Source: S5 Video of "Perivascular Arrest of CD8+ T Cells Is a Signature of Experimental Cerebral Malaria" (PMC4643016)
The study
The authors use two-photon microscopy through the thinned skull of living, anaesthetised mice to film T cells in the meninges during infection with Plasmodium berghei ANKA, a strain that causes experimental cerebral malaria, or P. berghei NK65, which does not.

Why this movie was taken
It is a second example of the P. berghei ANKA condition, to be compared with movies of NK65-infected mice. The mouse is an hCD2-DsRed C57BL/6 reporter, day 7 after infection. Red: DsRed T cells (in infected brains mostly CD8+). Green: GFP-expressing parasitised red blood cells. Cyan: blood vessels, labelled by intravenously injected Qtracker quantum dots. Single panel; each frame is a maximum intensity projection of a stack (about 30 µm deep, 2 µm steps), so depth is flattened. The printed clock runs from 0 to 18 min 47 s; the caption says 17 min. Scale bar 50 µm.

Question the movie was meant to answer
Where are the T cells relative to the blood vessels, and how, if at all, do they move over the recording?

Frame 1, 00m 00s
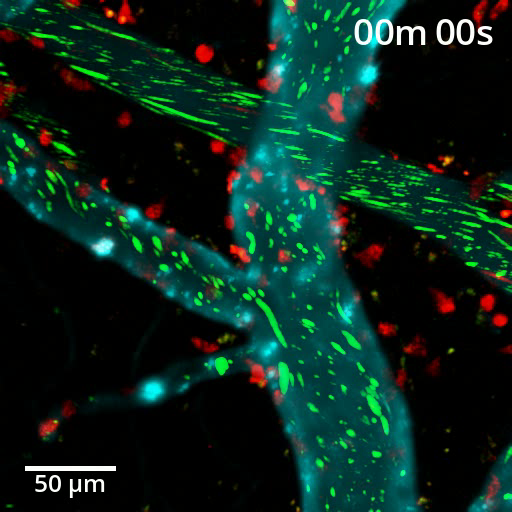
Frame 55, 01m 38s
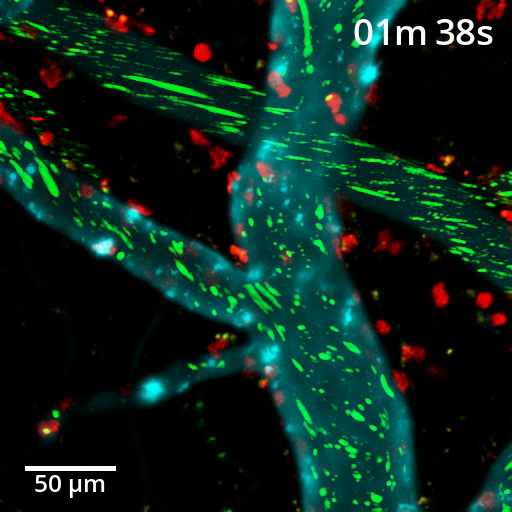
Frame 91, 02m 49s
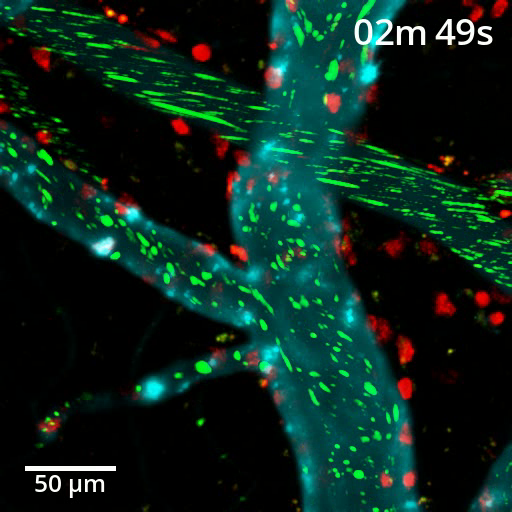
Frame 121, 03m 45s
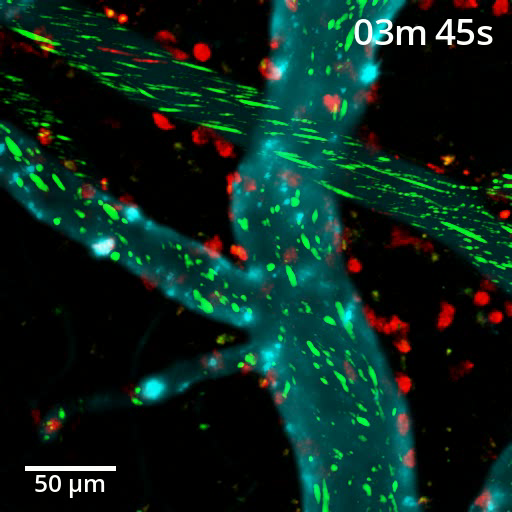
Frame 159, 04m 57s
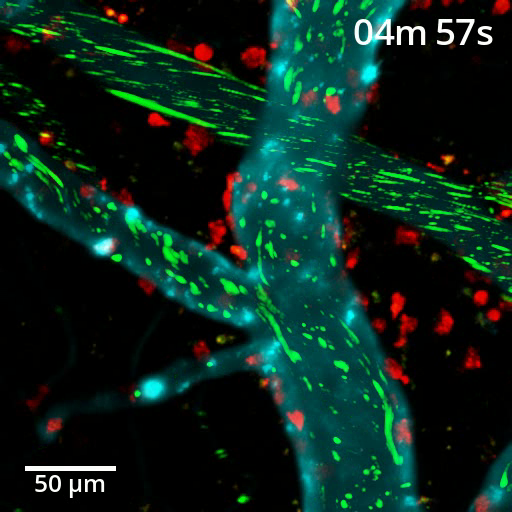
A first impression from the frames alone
A dim DsRed profile over mid-venule, missed by the notes, seems to hold for most of the recording. Seen: in most sampled close-ups a faint, cell-sized DsRed patch lies at nearly the same mid-venule place, clearest from 00m 00s to about 09m 30s and fainter or slightly displaced afterwards. GFP red cells change over it, making it briefly yellow (e.g. 00m 28s, 03m 03s, 07m 34s). Inference: it may be a T cell arrested on the venule's deep wall, dimmed by scattering and by blood above it. If so, firmly held cells at the deep wall are under-counted by eye and by intensity-threshold tracking, which would bias the measured speed upward. Identity across the whole movie is uncertain.

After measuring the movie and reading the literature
A faint T cell creeping over a vein
One faint red cell really does stay over the middle of a brain-surface vein for the whole 19-minute film, creeping about 10 micrometres, but its depth cannot be read from the flattened movie, and a speed bias from missing such cells was not shown.

What cannot be tested comes first: the cell's depth. Only projections are published, so whether it sits inside the vein, on its far wall or outside it stays open.

The patch itself is real. The 600 frames hold 80 distinct volumes without drift, and the patch exceeds local background in 80 of 80. The same follower started elsewhere over the vein never did so in 79 controls. A second method, linking one-minute medians, recovers it as one track across 20 of 20 windows. Its red does not rise when parasitised red cells sweep across it. It is therefore not bleed-through or a run of passing cells; a single T cell is the best reading.

It is also not quite still. It wanders about 10 um at roughly 1.5 um/min, with 48% of frame-to-frame steps below the paper's 2 um/min limit. The late displacement seen by the first reader is the cell creeping. It dims to under a third of its starting brightness, then partly recovers, with noisy width. That weakens a simple account of a cell sinking; changing shape or low reporter would also serve. The vein is about 55-60 um wide and the stack 30 um deep, so the far wall may not even be imaged. My cyan-shadow test was spoiled by a neighbouring spot that vanished.

Does missing such cells bias speeds? A strict threshold does lose this one: 80 of 80 volumes at low contrast, 4 of 80 at high. My first population test found no trend, but it fragmented this very cell and so was inadequate. The repaired test finds dim over-vessel cells slightly slower in all four movies, significantly in none; dropping them would raise mean speed by 0-15%, with no excess in ANKA. The bias is thus possible but unproven, and would not by itself create the ANKA-NK65 difference. For a luminal cell the question falls away, since the authors discard everything inside the vessel mask.

Two similar dim, slow cells appear in the other ANKA movie. The two NK65 movies tested have no dim one, though one holds a bright stationary object; too few for a strain claim.

Slow perivascular T cells are the source paper's theme. If luminal, this one sits awkwardly with 'Luminal (rolling)', but another study in the same disease model reports CD8 T cells arrested on luminal and extravascular surfaces. The observation stands; the finding is ordinary.

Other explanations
1) Unrelated passing cells: about 3%; no gap in 80 volumes, largest step 3.5 px, 0 of 79 controls match. 2) GFP or Qtracker bleed-through: about 2%; red does not rise with GFP, cyan at the patch is below its surroundings. 3) Autofluorescent debris: about 3%; it moves and is red-only. 4) T cell held on the luminal face of a wall: about 40%. 5) T cell outside the vessel, above or below: about 50%. Nothing I measured separates 4 from 5: the late cyan dip (ratio 0.70-0.85) is confounded by a cyan spot that vanished beside it. 6) Dim because of low DsRed or shape change rather than depth: about 40%, overlapping 4 and 5; the late re-brightening fits this as well as a depth change.

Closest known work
PMC5131904 (opened in passages), the nearest: in the same disease model, parasite-specific CD8 T cells arrest on or slowly crawl along luminal and extravascular surfaces of cerebral vessels; compartment assigned with a vascular mask. It covers either placement of this cell; it differs in OT-I cells and day 6. PMC4643016 (source, opened): slower, more arrested perivascular T cells in ANKA. PMC4102563 (passages): leukocytes, mainly monocytes, in brain vessels; less close. PMC4256476 and PMC7187339 (abstract openings only). Left as new: only the track of this one cell.

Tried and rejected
Drift (none). GFP bleed-through. Cyan shadow as a depth test (confounded; population 0.95-0.99 against null 1.00, SD 0.11). Steady sinking as the cause of dimming (it re-brightens). Full-rate brightness-speed tests: the tracker fragments dim cells and inflates their speed, so their null is withdrawn as strong evidence; replaced by a check. Slower dim cells outside vessels (2.4 against 4.9 um/min) largely reflect static yellow debris (means 4.5-5.0 without it). All speeds are 2D projections, not the paper's 3D values.

